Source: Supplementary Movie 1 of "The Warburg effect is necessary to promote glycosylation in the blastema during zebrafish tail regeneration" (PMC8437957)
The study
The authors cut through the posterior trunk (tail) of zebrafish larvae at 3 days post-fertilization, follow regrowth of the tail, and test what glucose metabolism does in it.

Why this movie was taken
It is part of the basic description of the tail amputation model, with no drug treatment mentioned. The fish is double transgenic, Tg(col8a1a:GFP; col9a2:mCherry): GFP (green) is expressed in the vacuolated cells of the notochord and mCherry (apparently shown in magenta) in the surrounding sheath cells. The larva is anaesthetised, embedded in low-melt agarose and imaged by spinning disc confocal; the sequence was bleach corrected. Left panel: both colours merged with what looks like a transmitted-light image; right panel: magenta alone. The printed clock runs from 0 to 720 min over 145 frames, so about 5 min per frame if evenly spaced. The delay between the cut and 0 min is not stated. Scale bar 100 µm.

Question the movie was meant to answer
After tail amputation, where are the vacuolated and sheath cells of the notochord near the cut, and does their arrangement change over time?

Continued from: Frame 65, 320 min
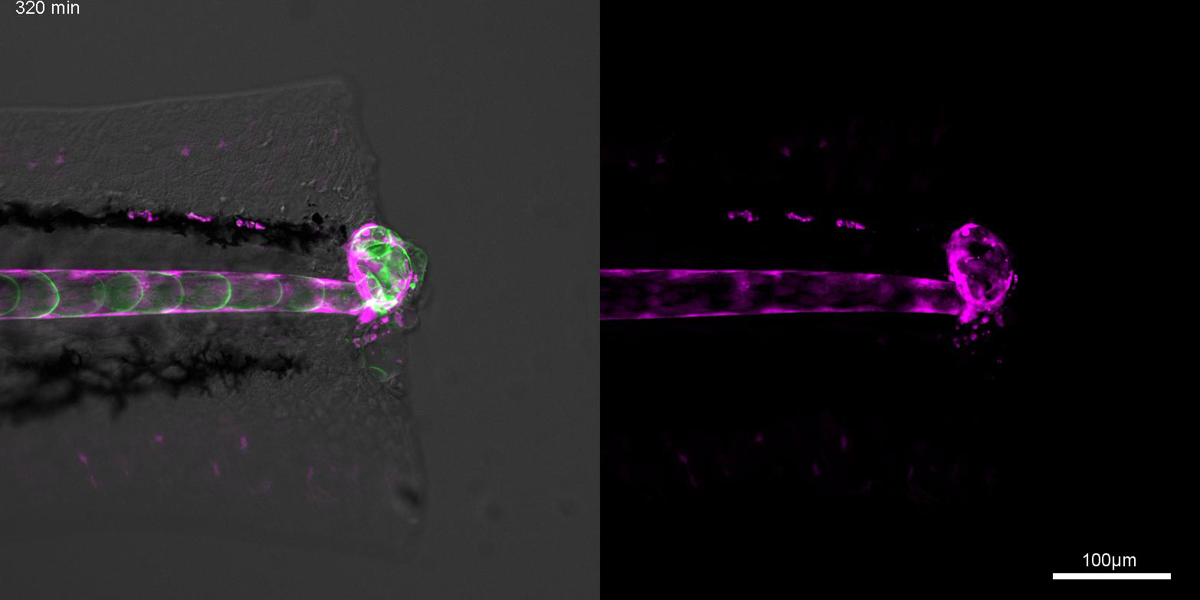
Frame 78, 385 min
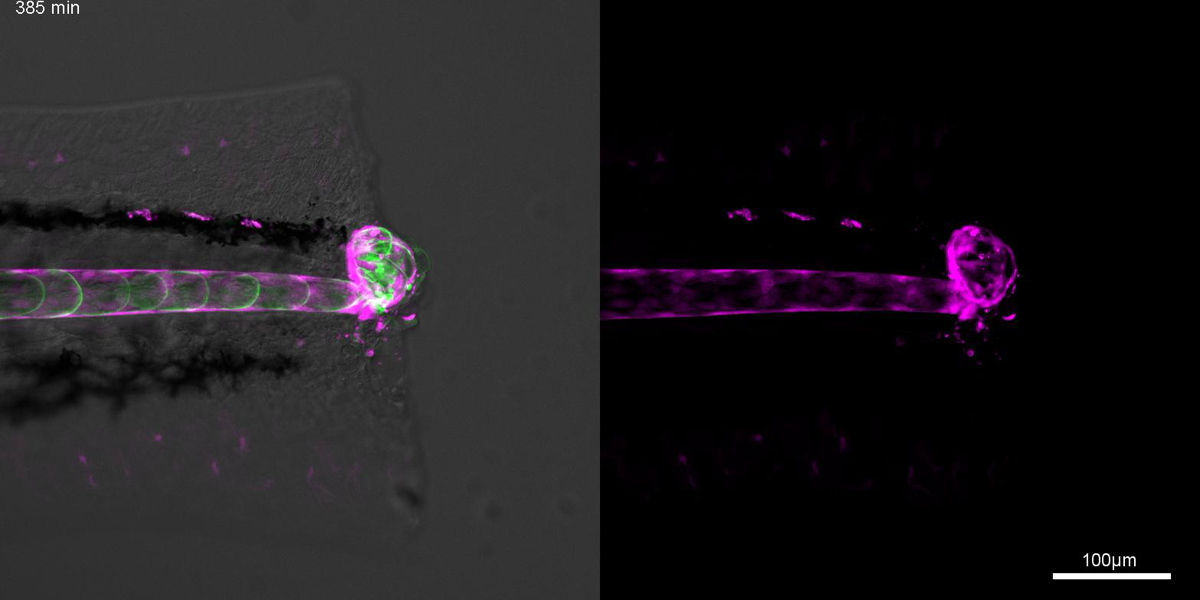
The notochord is still extruding, but in a pulse rather than at a steady pace. Vacuolated-cell boundaries run at about 0.4 µm/min from roughly 315 to 355 min, faster near the cut, then fall back to about 0.2 µm/min by 385 min. Over the 65 minutes this adds up to about 20 µm farther forward and 23–28 µm nearer the cut, with mild stretching toward the opening. The packed bead therefore has not blocked the outflow.

The pulse coincides with the compressed leading vacuolated cell shrinking and disappearing as a distinct mCherry-poor body by about 350 min. It probably emptied or was squeezed inside, letting the column move up, although a change in drive could also explain the pulse. The mCherry-bright sheath zone behind it then merges into a dense, flared mCherry-rich base, repeating the earlier alternation of vacuolated cell and sheath-rich plug.

The bead stays about the same size. A thin mCherry rim becomes more continuous along its distal side, consistent with sheath cells enclosing expelled vacuolated cells, although passive repacking remains possible. The angular GFP-positive outline beyond it shrinks and rounds, supporting a damaged membrane remnant. Ventrally, the GFP film on the clear swelling is gone by about 370 min and the swelling's outline fades, while mCherry-positive fragments disperse, some toward the trunk, perhaps carried by unlabelled phagocytes. The fin edge has not advanced.

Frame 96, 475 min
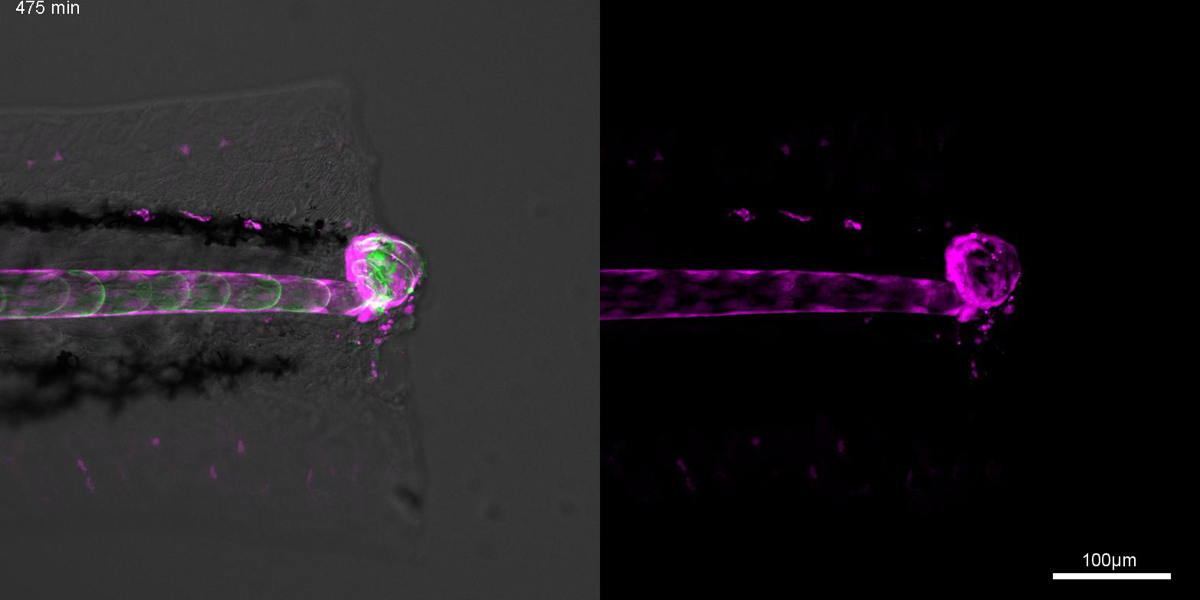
The notochord is still extruding, but more weakly. GFP-lined vacuolated-cell boundaries advance only about 17–20 µm in 90 minutes, roughly 60% of the previous rate, and the mild stretching near the cut has gone, so the column slides as one unit. Declining turgor or contraction, or resistance from the bead, could explain this. The sheath-rich plug stays packed at the bead's base, while the last GFP-lined boundary and its mCherry-bright zone close to within about 15–20 µm of it.

The bead rounds up without clearly growing: its dorsal top draws down several micrometres as its distal side fills out. GFP-positive material becomes more central, within an mCherry-rich shell that is thickest on the trunk-facing side, and the separate GFP-positive outline beyond the rim is no longer distinct. This strengthens the idea that expelled sheath cells enclose vacuolated cells, perhaps contracting around them, although surface tension or rotation could contribute. mCherry-positive fragments keep shifting ventrally, and the fin edge shows no clear advance.

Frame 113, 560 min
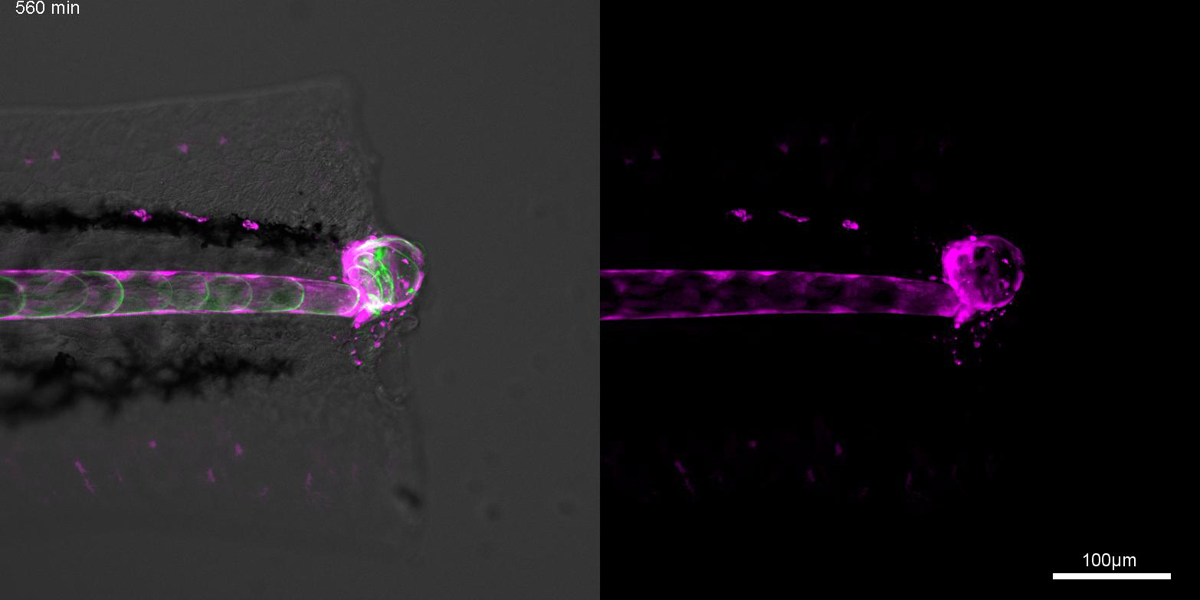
The notochord is still extruding at the slow pace reached by 475 min, so the drive has weakened but not failed. GFP-lined vacuolated-cell boundaries move about 15 µm toward the cut farther forward and 19–23 µm nearer the opening in 85 minutes, so mild stretching has returned.

The last GFP-lined boundary and its mCherry-bright zone reach the bead by about 530 min, and at 560 min the boundary is still a distinct arc pressed against the base. This vacuolated-cell front is therefore arriving intact rather than breaking up at the neck. Behind it, the terminal 40 µm or so of the column fills with diffuse mCherry, probably the next sheath-rich plug forming around a shrinking vacuolated cell, as in earlier cycles.

The bead widens slightly, by roughly 5 µm, and becomes more polarised. mCherry concentrates on the trunk-facing side and ventral base, while the distal half opens into mCherry-poor, GFP-lined compartments with only a thin, spotted rim. This weakens my idea of a contracting shell: sheath cells may instead accumulate at the neck while vacuolated cells fill the tip, though rotation remains possible. Shedding continues, and the fin edge shows no clear advance.

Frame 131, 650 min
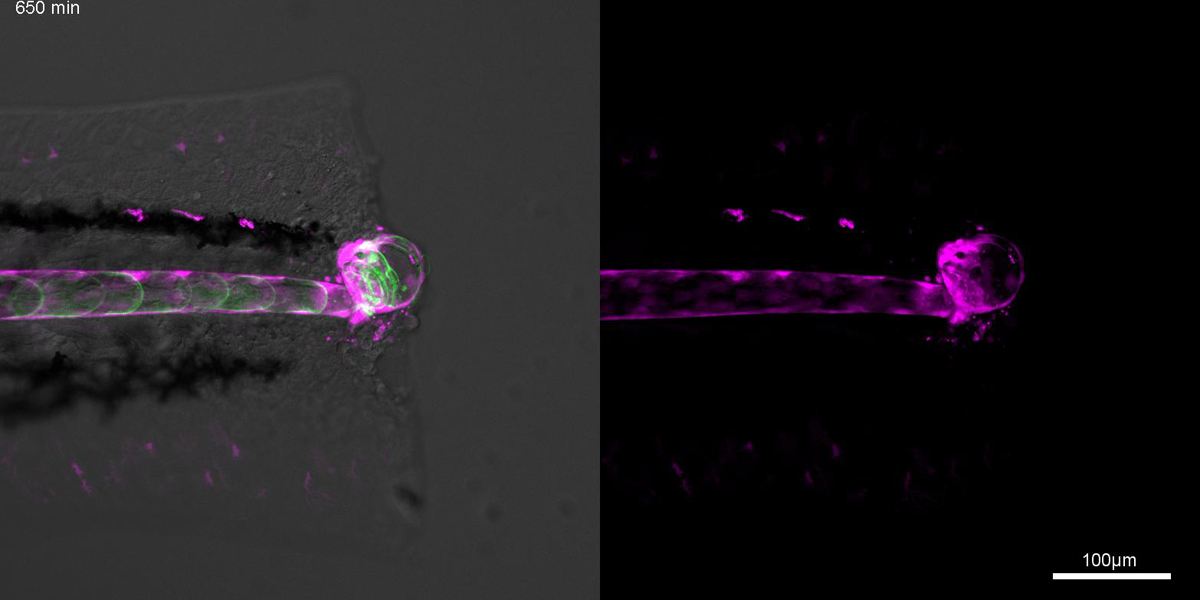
The notochord keeps extruding slowly for most of this interval and then surges at its end. GFP-lined vacuolated-cell boundaries advance about 16–20 µm in 90 minutes, with only slight stretching near the opening. The flow drops to about 0.1 µm/min by 640 min, then jumps to roughly 0.4 µm/min at 645–650 min. Near that moment an mCherry-poor gap opens on the bead's dorsal, trunk-facing side. Release of a compartment inside the bead may have eased the resistance, although a small focus shift at the same time makes the gap's sudden appearance less certain.

The sheath-rich segment at the column's end shortens from about 40 to 20 µm as the next vacuolated-cell front closes in. Its mCherry signal becomes denser beside the bead, supporting the view that it is another plug being compressed and fed into the base.

In the bead, the front that had pressed on the base at 560 min moves inside and joins a stack of nested, curved GFP-lined folds. These are therefore probably the crumpled membranes of vacuolated cells expelled one after another. Beyond them the distal half loses most of its remaining mCherry and becomes one large clear dome with a thin, smoother rim, probably a swollen cell or a fluid-filled space. Sheath material is concentrated at the neck and only thinly lines the tip. Ventral fragments now lie closer to the bead, and the fin edge shows no clear advance.

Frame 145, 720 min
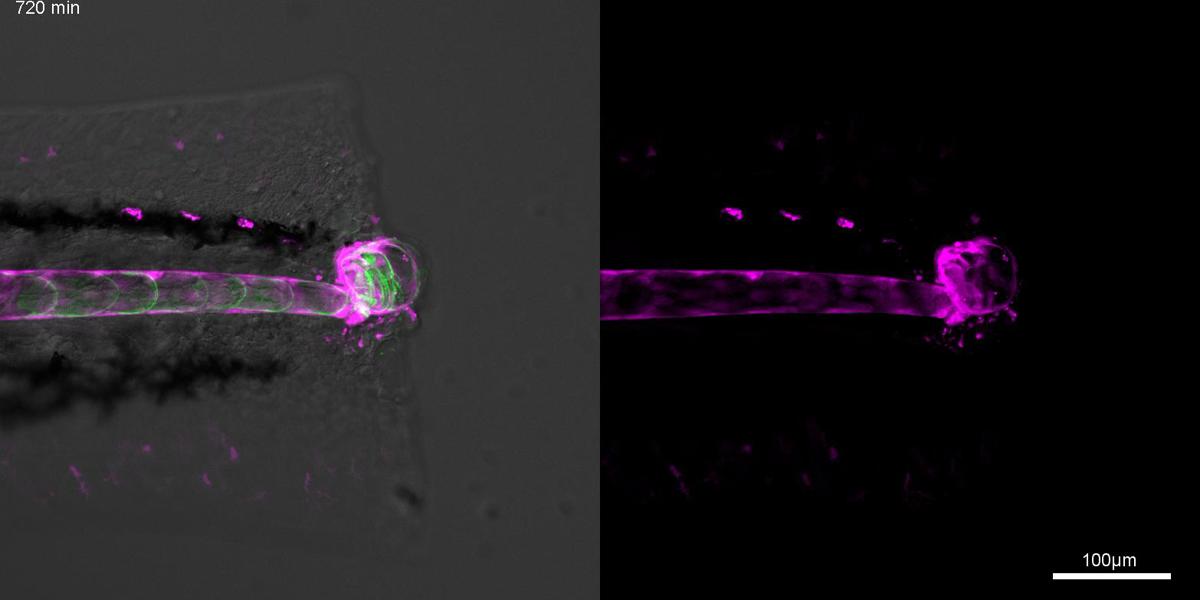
The notochord is still extruding when the movie ends, but the surge of 650 min has died away. GFP-lined vacuolated-cell boundaries advance about 11–16 µm in 70 minutes, fastest in the first 20–25 and only about 0.1 µm/min by the end. The last distinct one reaches the bead's base by about 675–685 min, flattening against it, and the sheath-rich plug ahead of it is compressed into that base, repeating the earlier cycle.

In the bead, the mCherry-poor gap on the dorsal, trunk-facing side widens and fills with GFP-positive material until about 675 min, then is crossed by mCherry and largely broken up by 720 min. A vacuolated cell may be collapsing there as sheath cells fill in around it, although repacking could look the same. mCherry is now densest on the trunk-facing half, with GFP-lined folds in the centre and a clear distal dome under a thin, spotted rim, so sheath material caps the tip only sparsely. mCherry-positive fragments increase around the ventral base, consistent with continued shedding.

Over 12 hours, both cell types kept moving into the bead and rearranging there. The cut fin edge shifted outward by less than about 10 µm, together with nearby fin tissue: this is stump remodelling before visible regrowth.

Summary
The notochord is a pressurised rod: vacuolated cells (GFP) swell inside a tube of sheath cells (mCherry) and surrounding matrix. Amputation opens it, and a bead containing both cell types already protrudes at 0 min. For 12 hours the column keeps sliding toward the cut, nearly 250 µm for one boundary followed almost throughout, while the fin edge shifts by less than about 10 µm. The flow is pulsed. It averages 0.5–0.6 µm/min to 90 min, slows to about 0.3, restarts abruptly at 150–155 min, slows again, pulses at 315–355, settles near 0.2 from about 385 and surges briefly at 650. Residual turgor, lengthwise contraction of the trunk (proposed in PMC6167316) or both could drive this. Vacuolated cells reach the neck one after another, and most surges coincide with the loss or crumpling of a membrane at the front. The bead grows from about 50 × 60 µm to 60 × 82 µm by 270 min, first dorsally, then broadens to about 76 × 70 µm.

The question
The movie answers this clearly for location and change, only partly for mechanism. Near the cut, vacuolated cells form a single row flanked by sheath, and both types occupy the bead beyond it (0 min). Their arrangement changes: a GFP-rich bead with patchy mCherry (0) gains mCherry-rimmed compartments (145, 230), then a thick mCherry shell around central GFP (475), and finally a dense trunk-facing sheath region, a central stack of GFP-lined folds and a clear distal dome under a thin rim (650–720). Whether sheath cells actively migrate and wrap, or are carried and repacked, remains unresolved, because individual cells cannot be followed in this view. After needle wounds, sheath cells migrate in and form a stopper-like seal over one to three days (PMC5811212), mostly later than this window.

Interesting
1. The outflow goes in bursts. Most of the row jumps 4–5 µm in five minutes at 75–80 and again at 150–155 min, just as the front cell's outline opens or its membrane kinks. A cell that plugs the neck and then bursts would explain this. I am confident of the jumps, less of the order of events; small focus shifts accompany the later surges at 315 and 650. Test with faster imaging, or by laser-puncturing the front cell during a slow phase.

2. Vacuolated cells probably lose fluid on the way out. They lengthen from about 35 to 43 µm while the rod narrows from about 41 to 31 µm, so their apparent volume falls by roughly a quarter. A clear swelling with GFP-positive membrane on its wall also appears at the ventral stump at 215–230 min. I am moderately sure, given the single view. Test with 3D imaging and a vacuole-lumen dye.

3. The sheath slides out too. mCherry bands along both flanks travel toward the cut, dorsally at nearly the same speed as the column and ventrally somewhat slower late on, so the labelled layer is not a fixed tube wall. I am fairly sure, although bulging cells could move some of the pattern. Sheath farther forward must stretch or supply more cells. Test by photoconverting sheath patches and labelling sheath nuclei and matrix.

